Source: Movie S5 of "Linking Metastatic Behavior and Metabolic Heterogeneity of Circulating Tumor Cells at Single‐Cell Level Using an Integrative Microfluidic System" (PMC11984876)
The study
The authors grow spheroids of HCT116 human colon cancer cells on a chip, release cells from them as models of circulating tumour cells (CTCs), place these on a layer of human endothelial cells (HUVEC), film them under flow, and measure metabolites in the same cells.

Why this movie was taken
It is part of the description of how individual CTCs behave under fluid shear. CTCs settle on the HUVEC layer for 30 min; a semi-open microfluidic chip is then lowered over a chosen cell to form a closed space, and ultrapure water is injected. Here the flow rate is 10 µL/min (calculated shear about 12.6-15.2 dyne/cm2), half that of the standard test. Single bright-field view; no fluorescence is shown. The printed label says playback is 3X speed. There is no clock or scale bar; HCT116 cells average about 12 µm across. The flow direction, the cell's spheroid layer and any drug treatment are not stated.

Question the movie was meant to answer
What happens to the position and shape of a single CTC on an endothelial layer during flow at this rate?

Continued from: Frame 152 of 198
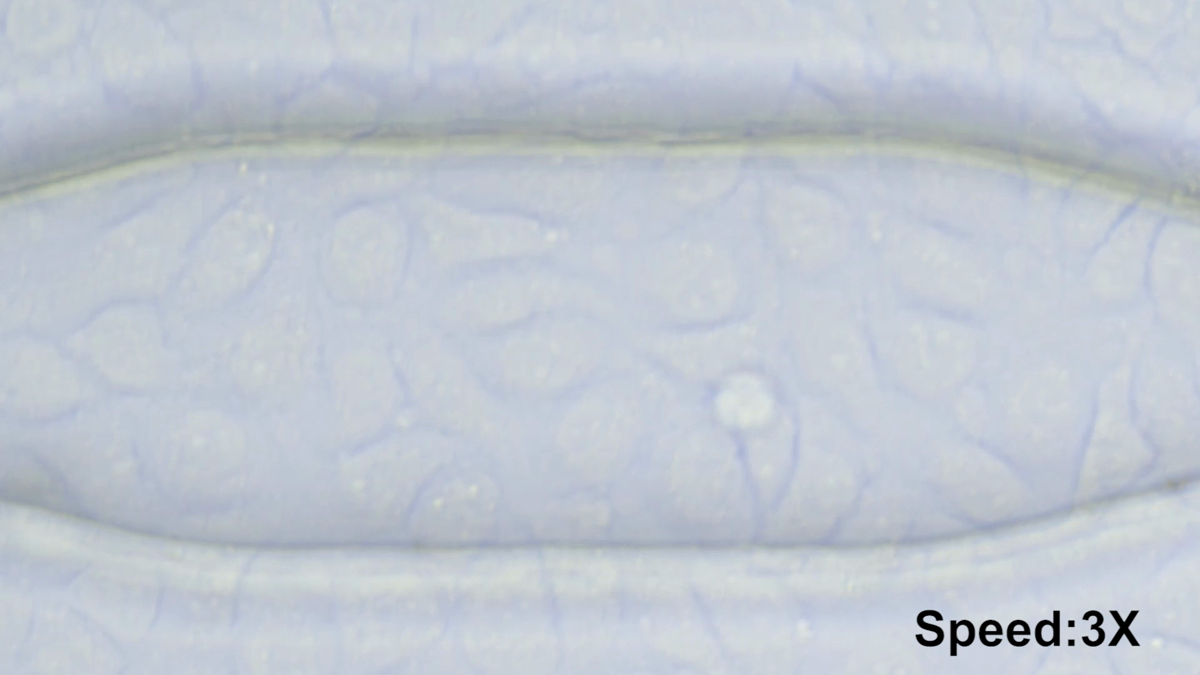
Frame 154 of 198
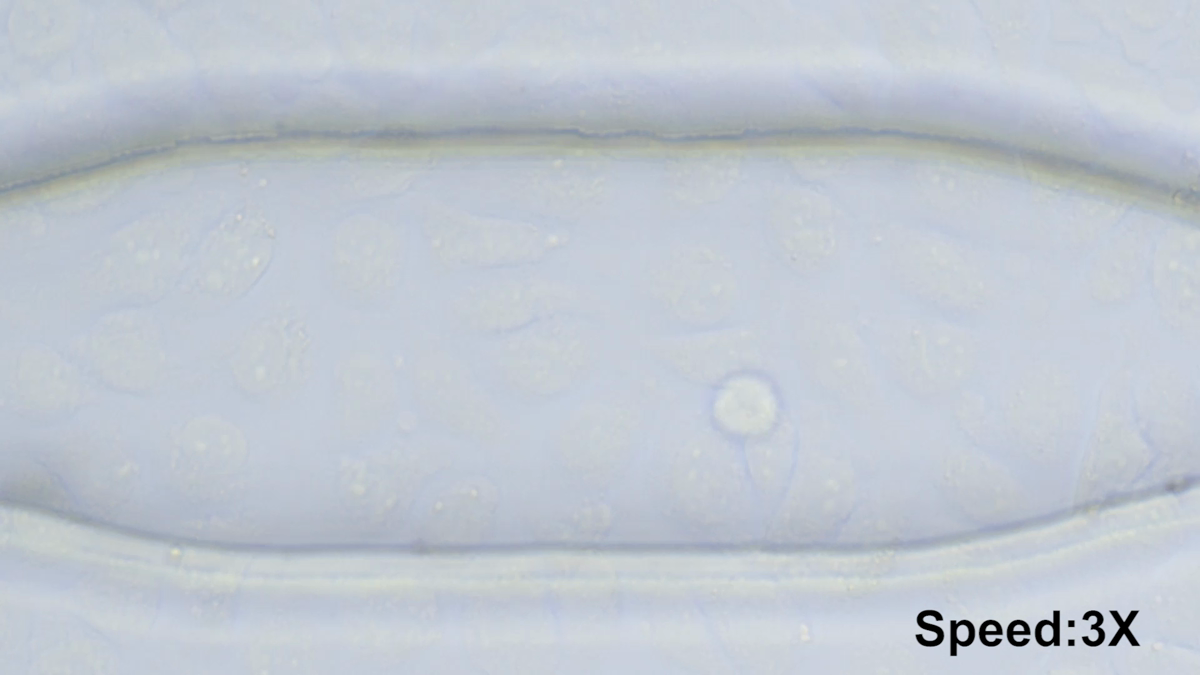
The tumour cell still shows no response to flow. It remains anchored among the same endothelial cells, and its centre moves by less than about a micrometre, too little to separate from the refocusing that happens at the same time. Its bright disc is wider again with a crisp, circular rim, which confirms that the narrowing in the last view was optical rather than water loss, and that the membrane and cortex still enclose a round, refractile body.

The endothelial cells' margins fade almost everywhere, outside the chamber as well as inside, so their junctions have not dissolved and the sheet has not retracted. Their nuclei, with the bright spots inside them, keep their places, and no gap appears around the tumour cell.

The two converging lines persist faintly, and so does the thin line that ends on the tumour cell's opposite side. That line divides a granular endothelial cell body from a smoother neighbour and was already there in the early frames, so it is more likely an endothelial margin than something the tumour cell has put out. A position where several endothelial cells meet therefore remains plausible.

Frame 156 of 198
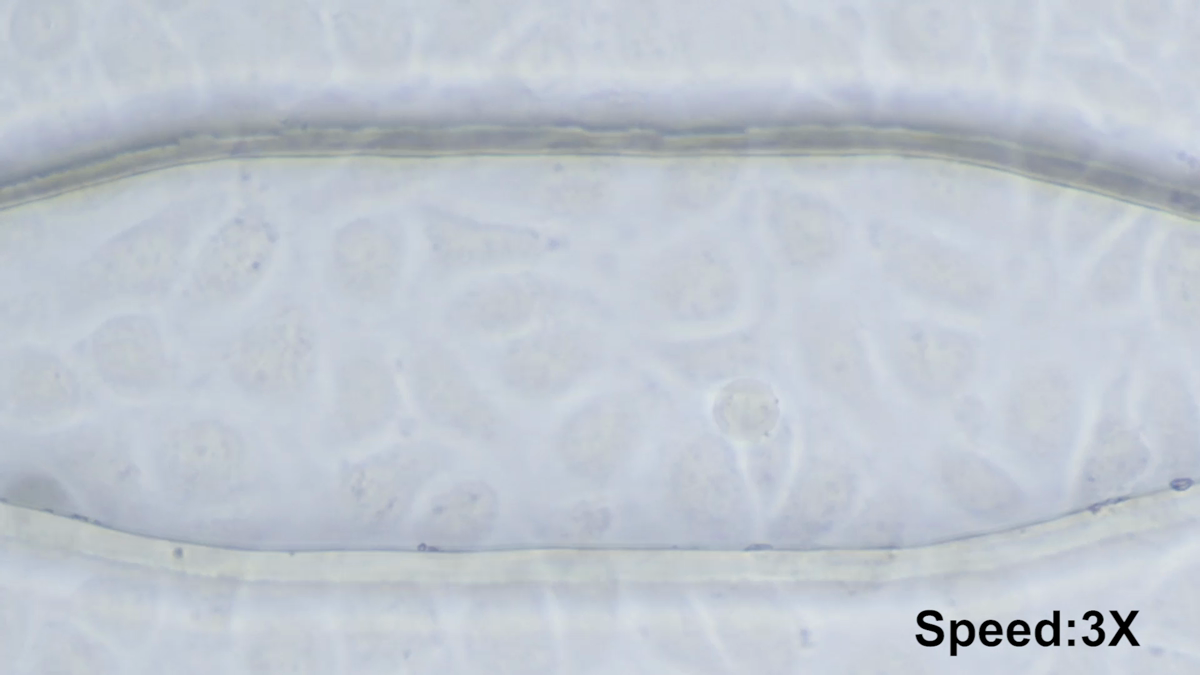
The tumour cell keeps its hold and its round shape: its centre stays in place relative to the neighbouring endothelial cells and its width is unchanged within error, so its adhesions and cortex are still not visibly yielding. Its bright interior turns dull and mottled, which could suggest lost cytoplasm. But endothelial granules turn from bright to dark and borders brighten in the same step, even outside the chamber, so a refocus explains it better than lysis. The new plane seems to cut through the cell: a denser, off-centre body, perhaps the nucleus, lies beside a smoother crescent that may be swollen cytoplasm, inside a continuous outline. Two small dark bodies sit at its edge and could be small blebs, vesicles or stuck debris.

This plane shows the endothelial cells as thicker bodies around their nuclei, separated by pale bands. The bands follow the same margins that were thin and dark a few frames ago, so focus probably exaggerates their width, and bright field cannot exclude narrow gaps between cells. The two lines below and beside the tumour cell return as clear bands, and another pale band approaches its opposite side. This supports attachment where several endothelial cells meet, without showing that the site strengthens the hold.

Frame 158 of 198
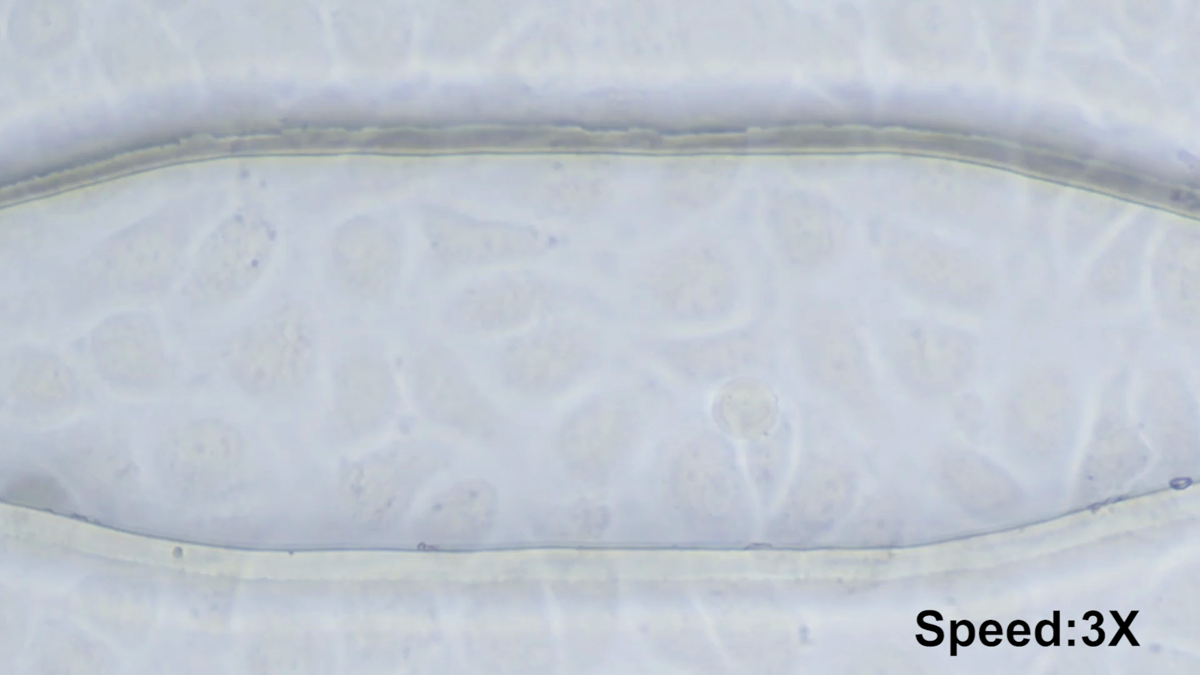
The tumour cell and the endothelium show no real response over this interval. The tumour cell stays anchored beside the same endothelial cells, round and unchanged in width within error, so its adhesions and cortex still hold against whatever drag is present. Its rim softens and its interior looks a little more even, but endothelial granules and margins also change slightly in contrast, so a small focus change explains this better than leakage.

The endothelial cells keep their bodies and nuclei in place, and the pale bands between them neither widen nor shift, so the sheet is not visibly retracting. The bands meeting the tumour cell also persist, consistent with attachment at or near a junction. Dark granules clustered on one endothelial cell hold their positions. They are probably vesicles or lipid droplets inside it, or debris stuck to its surface, rather than particles loose in the stream, so they cannot report the flow.

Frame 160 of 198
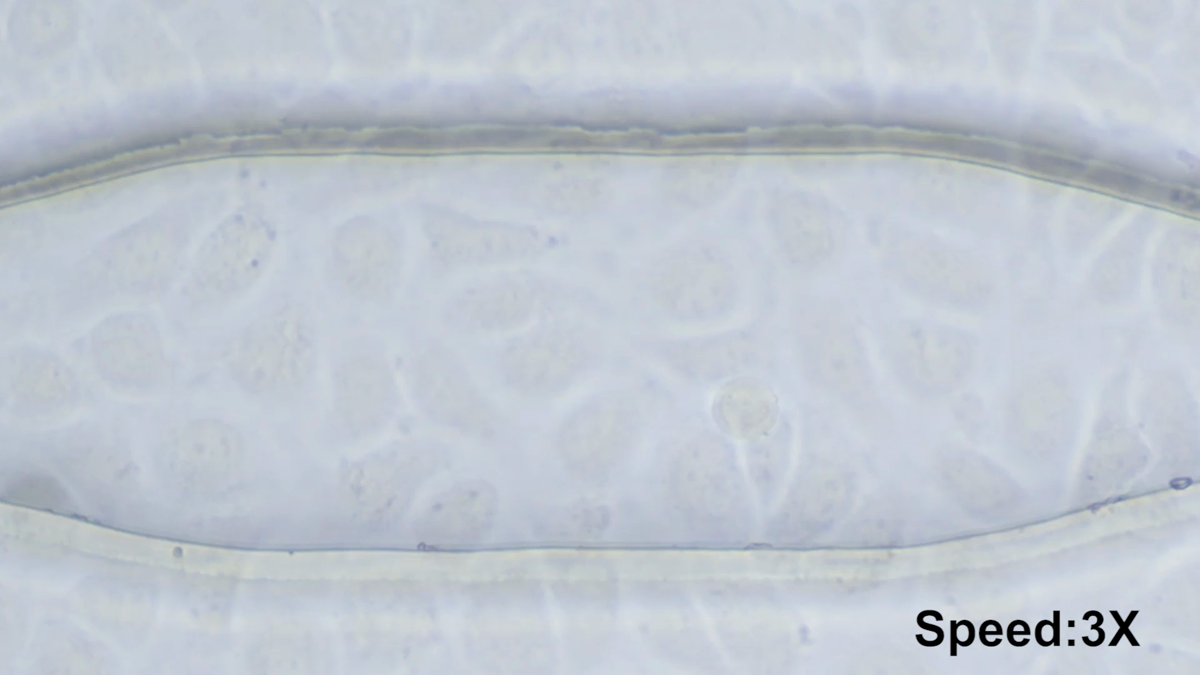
The tumour cell and the endothelium did not visibly change over this short interval. The tumour cell stays anchored beside the same endothelial cells, its width and circular outline unchanged within error, so its adhesions and cortex still hold against whatever drag is present. Focus is almost steady this time, which makes the comparison cleaner than the last few: there is no sudden slip, stretching, bleb or collapse to be masked by refocusing. The interval is too brief, however, to rule out slow swelling or leakage.

The endothelial cells keep their nuclei, granules and margins in place, including the pale bands that meet the tumour cell, so its foothold is not visibly retracting. Their slight loss of granule contrast is no larger than the small focus changes seen before and does not show that they are taking up water.

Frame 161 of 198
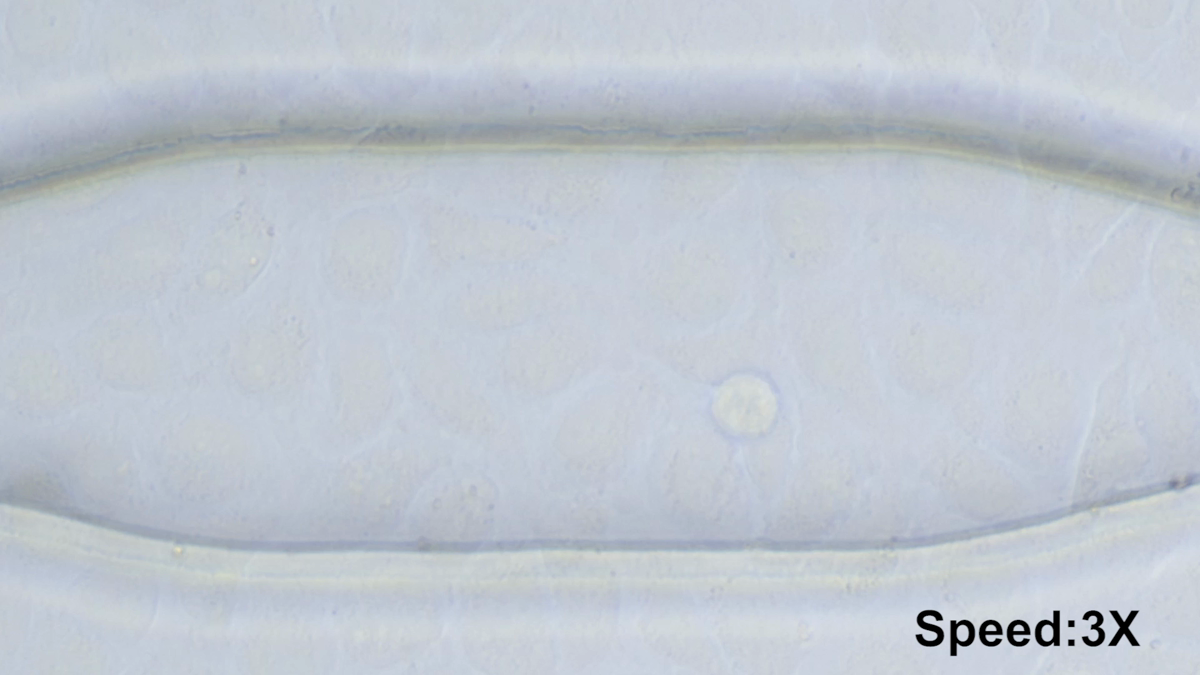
The tumour cell and the endothelium show no real response in this single-frame step. The tumour cell stays anchored beside the same endothelial cells, round and with its width unchanged within error, so its adhesions and cortex still hold against whatever drag is present. Its interior turns from dull to bright and refractile as the whole field, chip walls included, changes focus. This return of brightness supports the view that its earlier dullness was optical: a cell that had lost its cytoplasm could not regain that contrast.

The endothelial cells keep their nuclei in place while the broad pale bands between them shrink to fine lines, even outside the chamber. Junctions could not close that abruptly everywhere, so the width of those bands was largely a focus effect, as suspected. Fine lines still reach the tumour cell from opposite sides, which keeps attachment at or near a junction plausible.

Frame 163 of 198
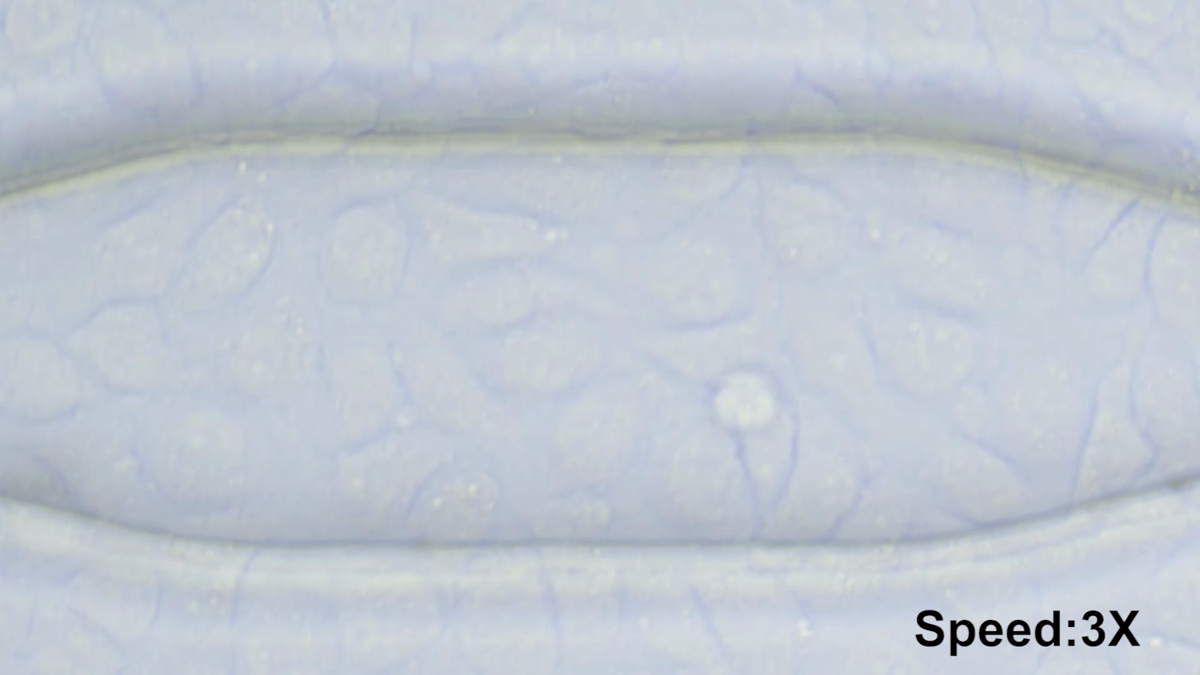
The tumour cell and the endothelium show no real response over this interval. The tumour cell stays anchored: it and a nearby endothelial granule shift together by well under a micrometre, so it has not slid over the layer. Its bright body looks about a tenth narrower and its edge slightly scalloped, which could suggest shrinkage or small blebs. But endothelial granules turn from dark to bright and margins from pale to dark in the same step, even outside the chamber, so refocusing is likelier, as with the earlier reversible narrowing.

The endothelial cells keep their bodies and nuclei in place, and this plane outlines many of them without a visible new gap. Two margins run from beneath and beside the tumour cell and converge, enclosing a narrow wedge. This is probably a thin part of an endothelial cell, which supports attachment at or near a junction, although a fold remains possible.

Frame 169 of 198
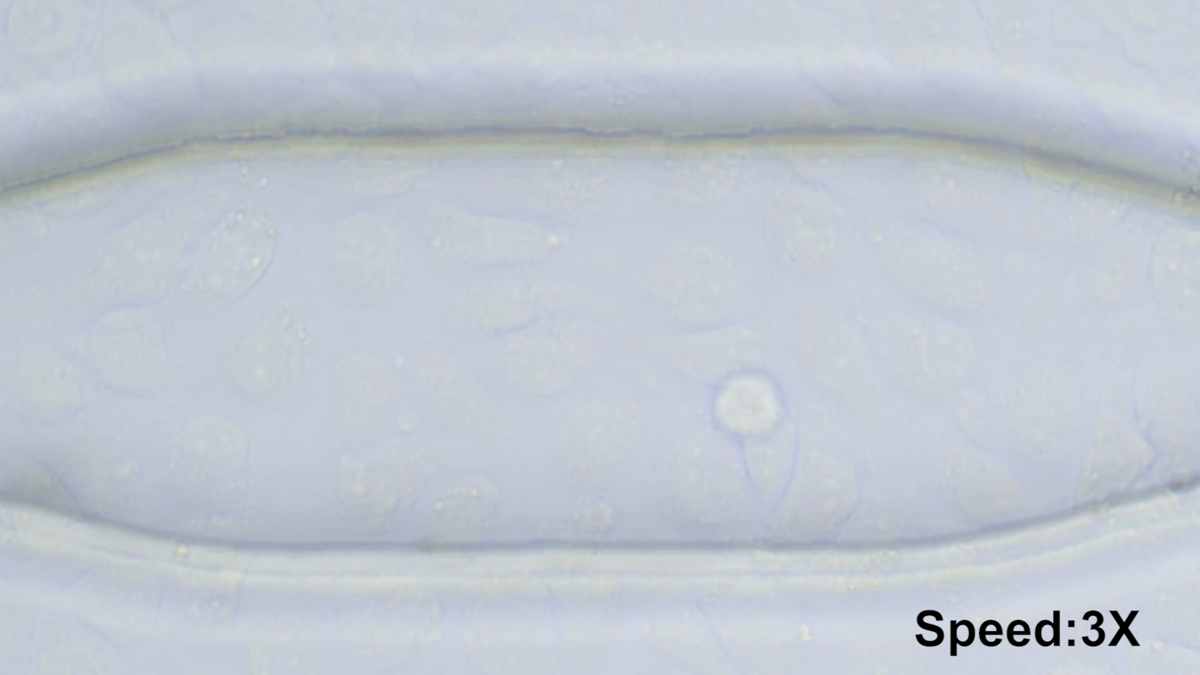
The tumour cell and the endothelium show no clear response. The focal plane shifts in a few small steps, and the tumour cell's bright body widens back to the size it had at a similar focus in frame 154. The narrowing in the last note was therefore optical, not shrinkage. Its centre moves by about a micrometre in the field, but the endothelial nuclei and granules around it move almost as far the same way. Set against the layer at that similar focus, the tumour cell has gained only about 0.3 µm along the chamber. That is near the limit of measurement and is not evidence of rolling or slipping, although a slow creep could begin this way.

The endothelial cells keep their nuclei and perinuclear granules, probably vesicles or lipid droplets, in their arrangement. Most of their margins fade, outside the chamber too, which argues against junctions opening. The two converging lines below the tumour cell remain clearer than most margins, so they may be thicker or lie at a different height. That leaves a raised junction, a membrane fold or thin tumour-cell processes all possible.

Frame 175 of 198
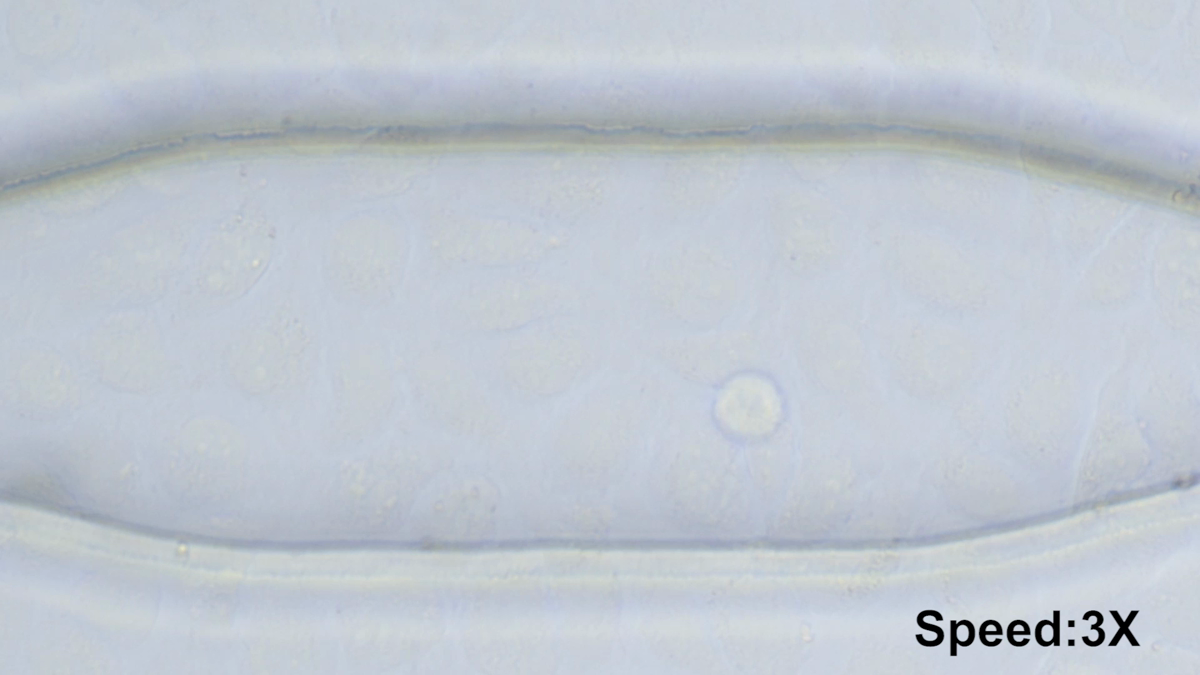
The tumour cell still holds to the endothelium, but it is beginning to creep. Compared with earlier views in nearly the same focal plane, its centre has moved over the layer by about 0.8 µm since frame 161 and 1.1 µm since frame 145, mostly along the chamber. Gradual stretching of the contact, or rocking on it, could produce so small a shift. The chip has also crept about 4 µm the same way along the chamber since frame 139 while the endothelial cells stayed still, so a push from the chip cannot yet be excluded. The cell stays nearly circular, and its continuous rim and refractile interior give no sign of gross lysis.

The two converging lines below it fade over a few frames, leaving only faint pale bands near the same place. Retraction of thin processes or a broken tether could remove such lines, but the tumour cell does not recoil. Endothelial granules dim and pale margins emerge across the field at the same time, so a gradual focus change is likelier. The lines therefore behave much like other endothelial margins, which slightly favours a junction or fold over tumour-cell processes. The endothelial cells keep their nuclei in place, with no visible retraction.

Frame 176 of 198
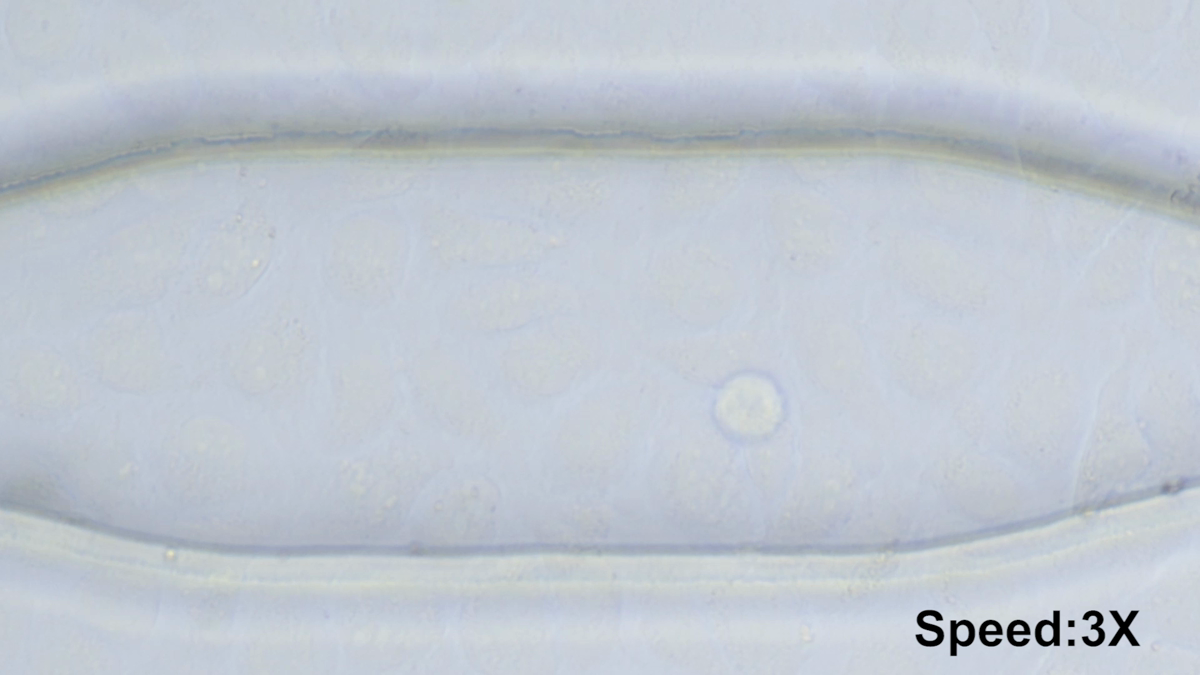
The tumour cell and the endothelium stay put while the chip itself moves. In one frame, both chamber walls and the specks on them slide by roughly a fifth of the tumour cell's width, about 3-3.5 µm, relative to the endothelial nuclei. The slip reverses the slow creep of the chip over the preceding frames and returns it close to where it lay at frame 139. The tumour cell keeps its place among those nuclei, within about 0.1 µm, and stays circular. Its hold is therefore to the layer, and the chip did not carry it forward. Release of pressure-driven flexing or a nudge during handling could move the chip, but the slip alone does not prove flow.

The endothelial cells resist too: fine margins crossing beneath and beside the wall keep their positions, with no visible tear or dragging. Their attachments to neighbours and substrate probably hold, or the wall barely touches them. The tumour cell's slightly brighter, more even interior and the fainter lines below it come with small contrast changes across the layer, so they do not show swelling or lost processes.

